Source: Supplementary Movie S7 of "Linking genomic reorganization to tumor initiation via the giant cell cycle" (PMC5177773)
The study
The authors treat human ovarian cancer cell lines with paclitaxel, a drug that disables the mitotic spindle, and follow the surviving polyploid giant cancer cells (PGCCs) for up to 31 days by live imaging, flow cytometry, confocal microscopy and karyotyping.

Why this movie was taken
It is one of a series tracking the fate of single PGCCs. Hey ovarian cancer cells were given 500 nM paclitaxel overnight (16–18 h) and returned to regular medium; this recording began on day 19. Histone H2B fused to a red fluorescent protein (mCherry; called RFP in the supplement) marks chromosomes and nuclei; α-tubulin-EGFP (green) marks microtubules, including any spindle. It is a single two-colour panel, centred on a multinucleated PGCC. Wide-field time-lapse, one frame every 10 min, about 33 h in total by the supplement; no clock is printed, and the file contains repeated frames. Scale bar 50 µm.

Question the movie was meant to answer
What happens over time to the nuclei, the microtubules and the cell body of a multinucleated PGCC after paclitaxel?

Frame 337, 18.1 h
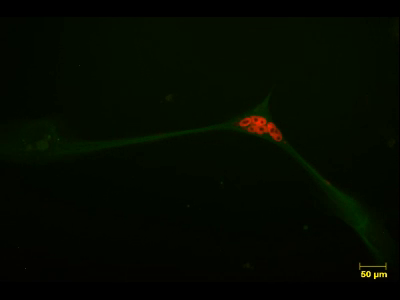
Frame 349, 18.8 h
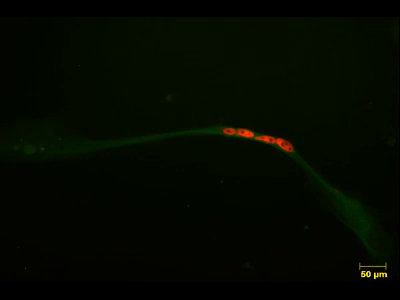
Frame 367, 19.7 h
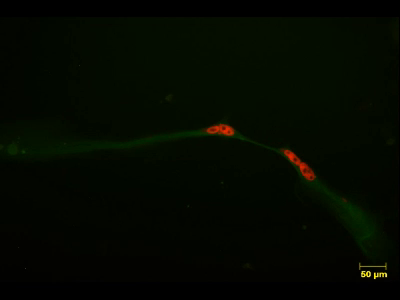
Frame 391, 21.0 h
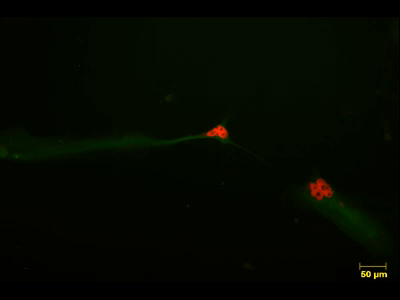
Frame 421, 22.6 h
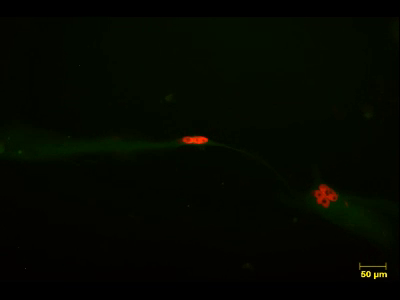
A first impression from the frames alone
A multinucleated giant cell partitions whole interphase nuclei into two cell bodies without a spindle. Seen: after 18.1 h the nuclei line up, separate into two groups and move apart while the cytoplasm between them thins from a band to a thread; the thread is undetectable by about 25.2 h. Nucleolar holes and smooth outlines persist, with no condensation, rounding or spindle. Established knowledge: migration-driven cytofission without mitosis occurs in other cells. Inference: traction between opposed adhesive ends lets a post-paclitaxel giant cell lower its nuclear load without passing a mitotic checkpoint. Final abscission is probable but not proven, because the tubulin signal is dim.

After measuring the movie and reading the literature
Giant cancer cell pulls in two without mitosis
One drug-surviving giant cancer cell shares its ready-made nuclei between two halves that draw apart until the strand between them can no longer be seen, an event the source paper itself shows, describes as spindle-free cytofission and counts.

What could not be tested comes first: the movie has no membrane marker, force measurement or inhibitor, so cause, complete severance and any checkpoint claim stay unproven. Everything below is one event in one cell.

The event is real. A giant cell that already holds several nuclei in frame 1 lies between two long processes. Its nuclei line up at frame 343 and stand in two groups by 349. The groups move from 38 to 102 pixels apart within four images and reach 188 by 457. The cytoplasm between them thins to a strand whose contrast falls from 10.5 to 1.3-3.7 and to near background from 469; by eye it is gone at 463. One caution: part of the strand already reads as background while it is still visible, so detection is near its limit. The halves then spread and do not re-merge.

No mitosis is seen. Outlines stay smooth, nucleolar holes persist, and total H2B signal is unchanged across the split, shared about 44:56. Untreated S1, viewed the same way, shows clear rounding and condensation.

The interpretation goes beyond the data. The left end does move outward while the nuclei part, as traction predicts, but the right mass hardly moves and the right nuclei travel into it, so retraction or recoil may contribute. The last upper arm retracts just before the split, but an earlier arm was lost with no split: 1 of 2 losses, so a trigger is not supported. Nuclei per cell fall; total H2B does not.

The finding is not new. Fig. 2f shows this cell and its caption says cytofission in the absence of a spindle; the supplement says asymmetric cytofission with unequal numbers of nuclei; the text gives 4 and 6.3%. Traction-driven cytofission of bridged interphase fibroblasts is in print (PMC6702736), as is crawling-driven tearing in Dictyostelium (PMC2645504).

Two corrections are useful. The file's roughly 103 images match Fig. 2f at 15-min spacing: about 25.5 h, not 33 h, with about 5 h from separation to rupture. And the text's 'nuclear fission', redrawn in Fig. 6, does not fit a cell whose nuclei were separate from the start.

Of five other movies opened, none clearly repeats the event; S6A loses a strand between two cells of unproven common origin. The result is ordinary for this paper.

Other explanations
(1) Nuclear fission, the paper's wording: against, separate nuclei are visible in frame 1 and in the Fig. 2f 00:00 inset and no nucleus is seen to be cut; a very thin chromatin bridge is not excluded. About 5%.
(2) Two cells that were never fully one (persisting bridge or overlap): against, one nuclear cluster in one green body for about 14 h with no visible boundary; for, no membrane marker, and history before day 19 unknown. About 10%.
(3) Mitosis missed between images: against, 15-min sampling, unchanged H2B, S1 shows what mitosis looks like. Under 2%.
(4) Strand persists below detection: for, green field mean falls from about 10 to 4.6 and the strand is near the limit; against, tapered remnants, no re-merging, independent movement. About 15%.
(5) Display or splice artefact: repeats are padding; an apparent field shift near 427 moves both halves together. Under 1%.
(6) Recoil or tail retraction rather than two-sided traction: open, about 35%; see the right-end measurement.

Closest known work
Nearest: PMC5177773 (source, opened): same cell, same claim; leaves as new only the H2B share, the corrected clock and the end and arm movements.
PMC6702736 (opened): BJ and BJ-LT fibroblasts left joined by a septin-stabilised bridge separate by traction in interphase (cytofission) after 5-6 h of adhesion. Same: interphase rupture of a thin bridge. Differs: non-cancer lines, bridge left by failed abscission, no paclitaxel.
PMC2645504 (opened): model of cytofission by crawling; cites cell-cycle-independent tearing in Dictyostelium.
PMC11394378, PMC9957731, PMC9368617, PMC8334289 (opened, passages only): polyploid cells budding or replicating; no matching two-way split in the passages returned.
Recalled but not found by search, so untested: a PNAS paper on interphase cytofission after failed cytokinesis in human cells.

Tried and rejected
Arm loss as a general trigger: 1 of 2 losses only, plus one partial loss that reversed; downgraded from 0.3 to 0.15. Symmetrical traction: right end did not advance measurably. Column-maximum strand measure: control picked up other cell parts; replaced by least-cost path with offset controls. Speck tracking for stage shift failed, so no drift figure. Counting nuclei from nucleolar holes is unreliable; lobe counts are approximate. The small red fragment in the right process is the authors' 'budded nucleus' and was not pursued.

